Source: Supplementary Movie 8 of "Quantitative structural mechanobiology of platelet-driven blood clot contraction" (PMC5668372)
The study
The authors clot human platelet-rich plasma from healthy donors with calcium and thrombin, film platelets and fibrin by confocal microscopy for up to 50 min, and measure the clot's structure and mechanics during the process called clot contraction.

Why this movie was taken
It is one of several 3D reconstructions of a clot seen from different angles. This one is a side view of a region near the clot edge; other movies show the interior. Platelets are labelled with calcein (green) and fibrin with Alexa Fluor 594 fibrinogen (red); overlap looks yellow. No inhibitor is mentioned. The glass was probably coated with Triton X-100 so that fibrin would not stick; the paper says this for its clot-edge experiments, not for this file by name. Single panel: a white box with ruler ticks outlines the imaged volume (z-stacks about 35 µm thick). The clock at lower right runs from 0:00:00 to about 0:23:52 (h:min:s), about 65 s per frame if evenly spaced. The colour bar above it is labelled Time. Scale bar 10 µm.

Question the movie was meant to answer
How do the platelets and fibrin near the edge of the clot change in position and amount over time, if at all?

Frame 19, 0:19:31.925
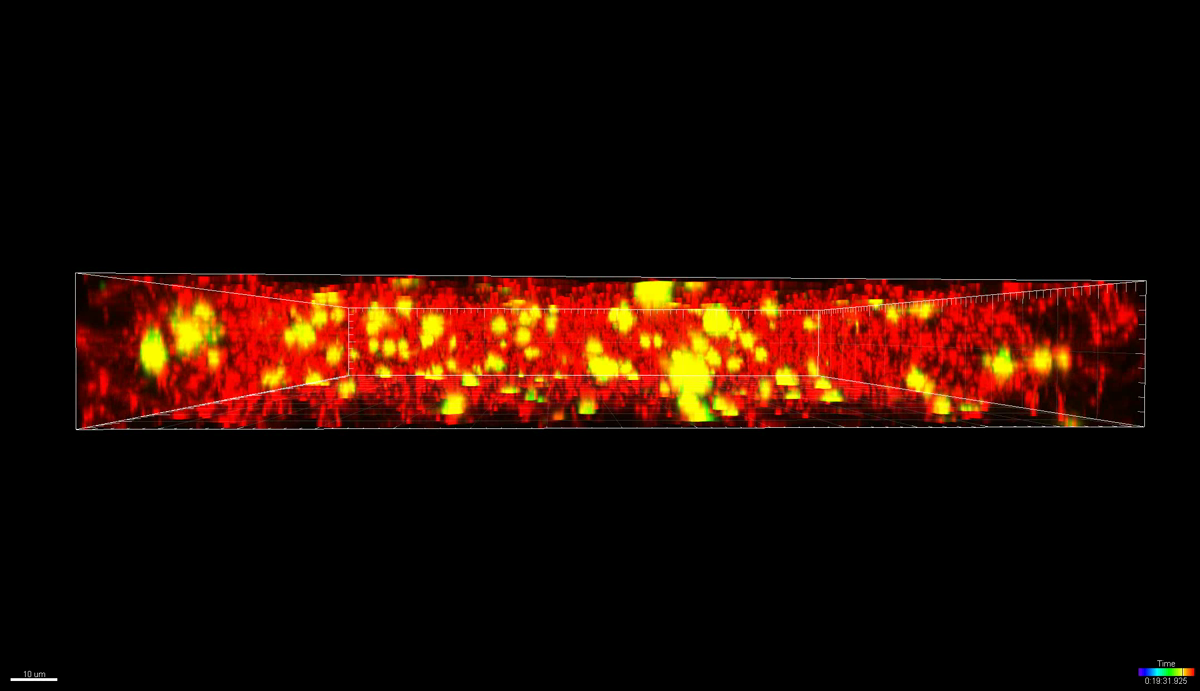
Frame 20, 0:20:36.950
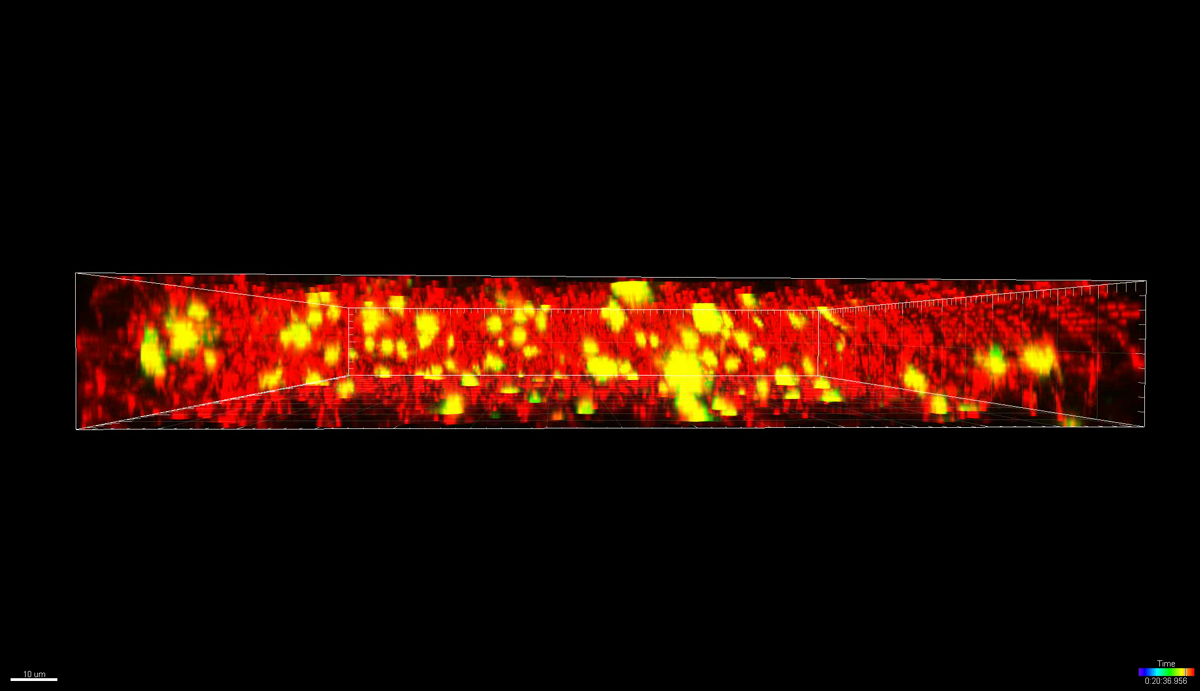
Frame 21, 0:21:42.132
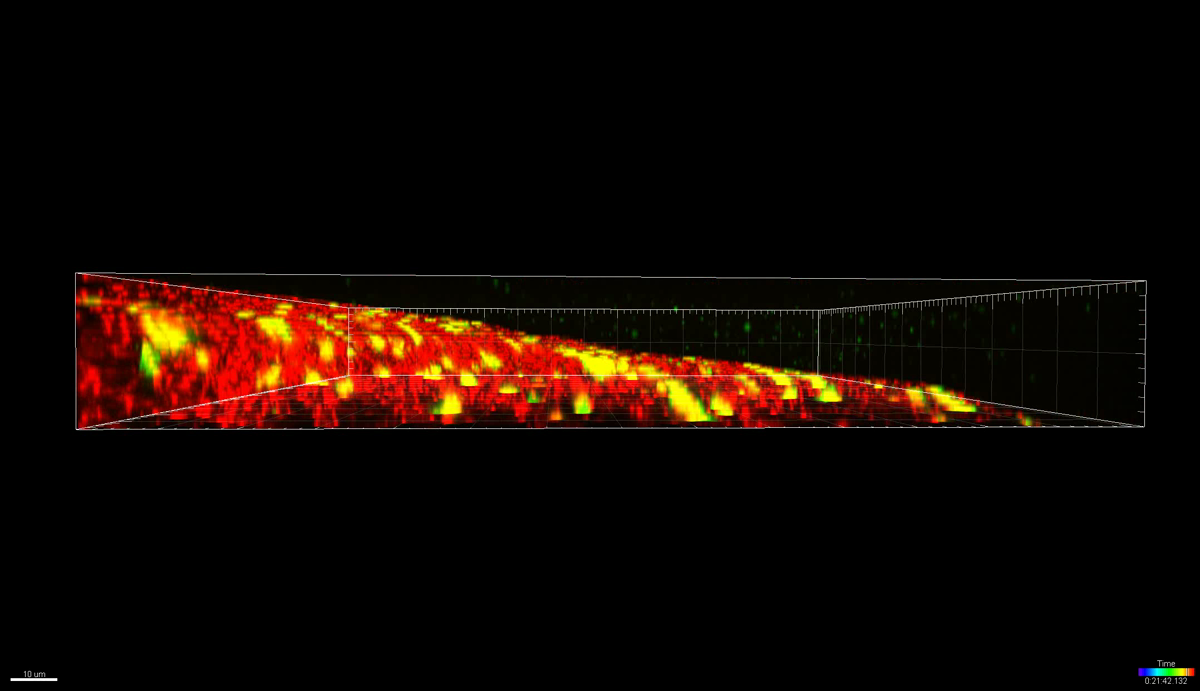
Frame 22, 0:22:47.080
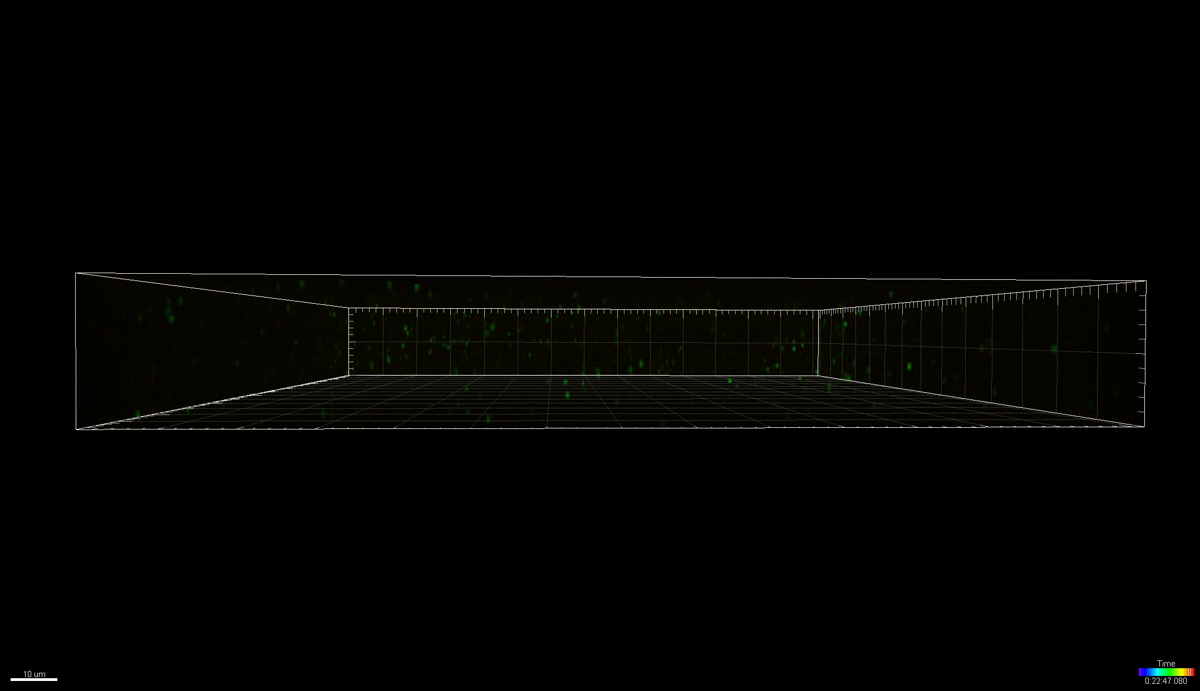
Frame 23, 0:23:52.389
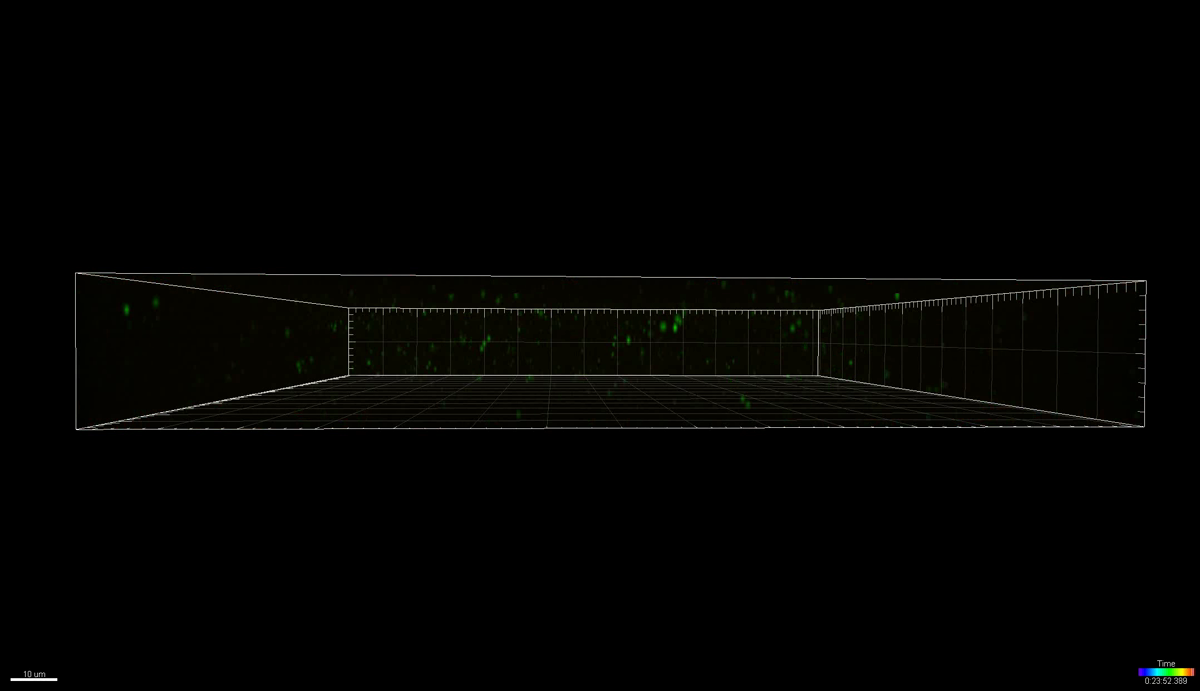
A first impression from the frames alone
The clot retreats by sudden whole-base release, far faster than the preceding shear. Seen: in frame 20 the clot fills the volume, in frame 21 it is a wedge, and in frame 22 it is absent. Earlier motion was about 1 µm per minute or less, reaching about 3 µm per minute at the roof. Inference: platelets stored elastic tension while adhesion held, and the retreat was mainly recoil (a stick-slip edge), not faster myosin work. A release elsewhere that dragged this region away, or lift-off, would look similar.

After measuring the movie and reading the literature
Clot edge clears the view within two minutes
In one filmed blood clot, after 20 minutes of slow but finally accelerating creep, the edge left the whole imaged field within about one to two minutes; the wedge seen in one frame is probably in large part the microscope scanning upward while the clot moved, and what caused the retreat was not tested.

What could not be tested comes first: no force, adhesion, inhibitor or wide-field record exists for this event, so its cause is inference. It is one event in one clot. The only other clot filmed (Movies 10 and 11) does not show it.

For about ten minutes this clot margin barely moves. Platelets shift by about 0.2 µm per 65 s frame around frame 10, then the fastest move 0.9, 1.6 and 4.3 µm in three successive frames, all inward. In the next frame about half the fibrin signal is gone, and in the one after all of it. The three views of this acquisition agree. Comparing each height with itself a frame later, roof and floor each lose about 130-140 µm of clot in about 65 s, or about 2 µm/s. That is about thirty times the fastest platelet one frame earlier and nine times the maximum in Fig. 6d.

The first reader took frame 21 as a snapshot of a wedge and inferred release of the whole base. I think the wedge is largely a scanning effect. A single round disc in frames 19 and 20 becomes a row of five or six equal discs about 2 µm apart in frame 21, and all five objects I picked by hand are smeared along the same axis. The likely reason is that successive planes caught a moving platelet. Leaning objects rise from 6 of 52 in frame 20 to 12 of 36 in frame 21, but lean would also follow from real shear, and my automatic chain search did not distinguish frame 21 from controls. So the scanning account rests mainly on one clear object and four supporting ones.

Rigid drift is unlikely: left-hand objects stay upright (median lean 0.03) while right-hand ones lean (0.66). Lifting out of the thin slab, or a disturbance at the unseen edge, remains open. Tension is plausible because the paper's rheometry shows stress rising through this period, but the ramp also fits accelerating active contraction.

In the second clot the edge moves about 38 px per 42 s frame at its fastest, near 0.2 µm/s if the field is 212 µm wide, with a gap opening below before it partly returns.

The paper reports faster edges and cites these movies; I found no mention of this abrupt retreat in the text, Figs 4-6 or supplement. Recoil after adhesion failure is known for single cells in fibres (PMC6414652). Verdict: fast retreat real, simultaneous base release unsupported, recoil possible (0.4).

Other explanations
1) True static wedge over an adherent base, then base release before frame 22. The repeated discs speak against it as the main account (1 clear case, 5 of 5 hand-picked objects smeared), but lean is also what shear gives and the automatic chain count did not help; some real shear likely coexists. 0.15-0.2.
2) Rigid stage drift or clot sliding: should lean all objects equally; the left third does not lean (0.03 vs 0.66). However, if scanning is bottom-up, x and height partly covary, so this is strong but not absolute. 0.05.
3) Disturbance at the unseen edge (flow, bubble, meniscus, knock): not testable; the ramp is mildly against. 0.2.
4) Lift-off upward out of the thin slab: not testable here; in Movie 11 a gap opens beneath the edge. Would make 2 µm/s a front speed, not a material speed. 0.2 as dominant motion.
5) Ordinary active contraction summed over a wide clot: the ramp fits; the about 30-fold jump and Movie 11 do not. 0.15.
6) Bleaching, splice, display scaling: excluded by graded clearance and three agreeing views.
Causes 3-5 can overlap with recoil, so these do not sum to one.

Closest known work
Nearest: PMC5668372 (the source, opened): same movie and faster edges; left as new are the abrupt retreat at about 2 µm/s, its ramp, and the scan distortion. Nearest for mechanism: PMC6414652 (opened, passages): contractile cells stretch a fibrous matrix, adhesion failure then gives sudden recoil; same proposed mechanism, but single cells in synthetic fibres, whereas here the mechanism is untested. PMC7998474 (opened, passages): border platelets modelled to move faster; clots made in surfactant-coated tubes to avoid adhesion, and adhesion to holders said to prevent 'clot collapse'; no live release. PMC10449797 (opened, passages): model calibrated on the source paper, edge platelets faster; no substrate detachment in the passages read.

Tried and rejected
Came out against or uninformative: automatic chain count did not separate frame 21 from controls and missed the clear chain; x-elongation fraction is weak, 12% vs 8% in frame 17; z-plane autocorrelation gave no period, so plane time is unmeasured. Movie 11 objects also lean modestly in frames 22 and 24 (11 of 61 and 11 of 59 leftward), so lean is not unique to the abrupt event. Roof-row edge tracking in Movie 11 is noisy. First crop was black; phase correlation failed on a library error and was replaced by template matching. Dewetting searches found nothing relevant.

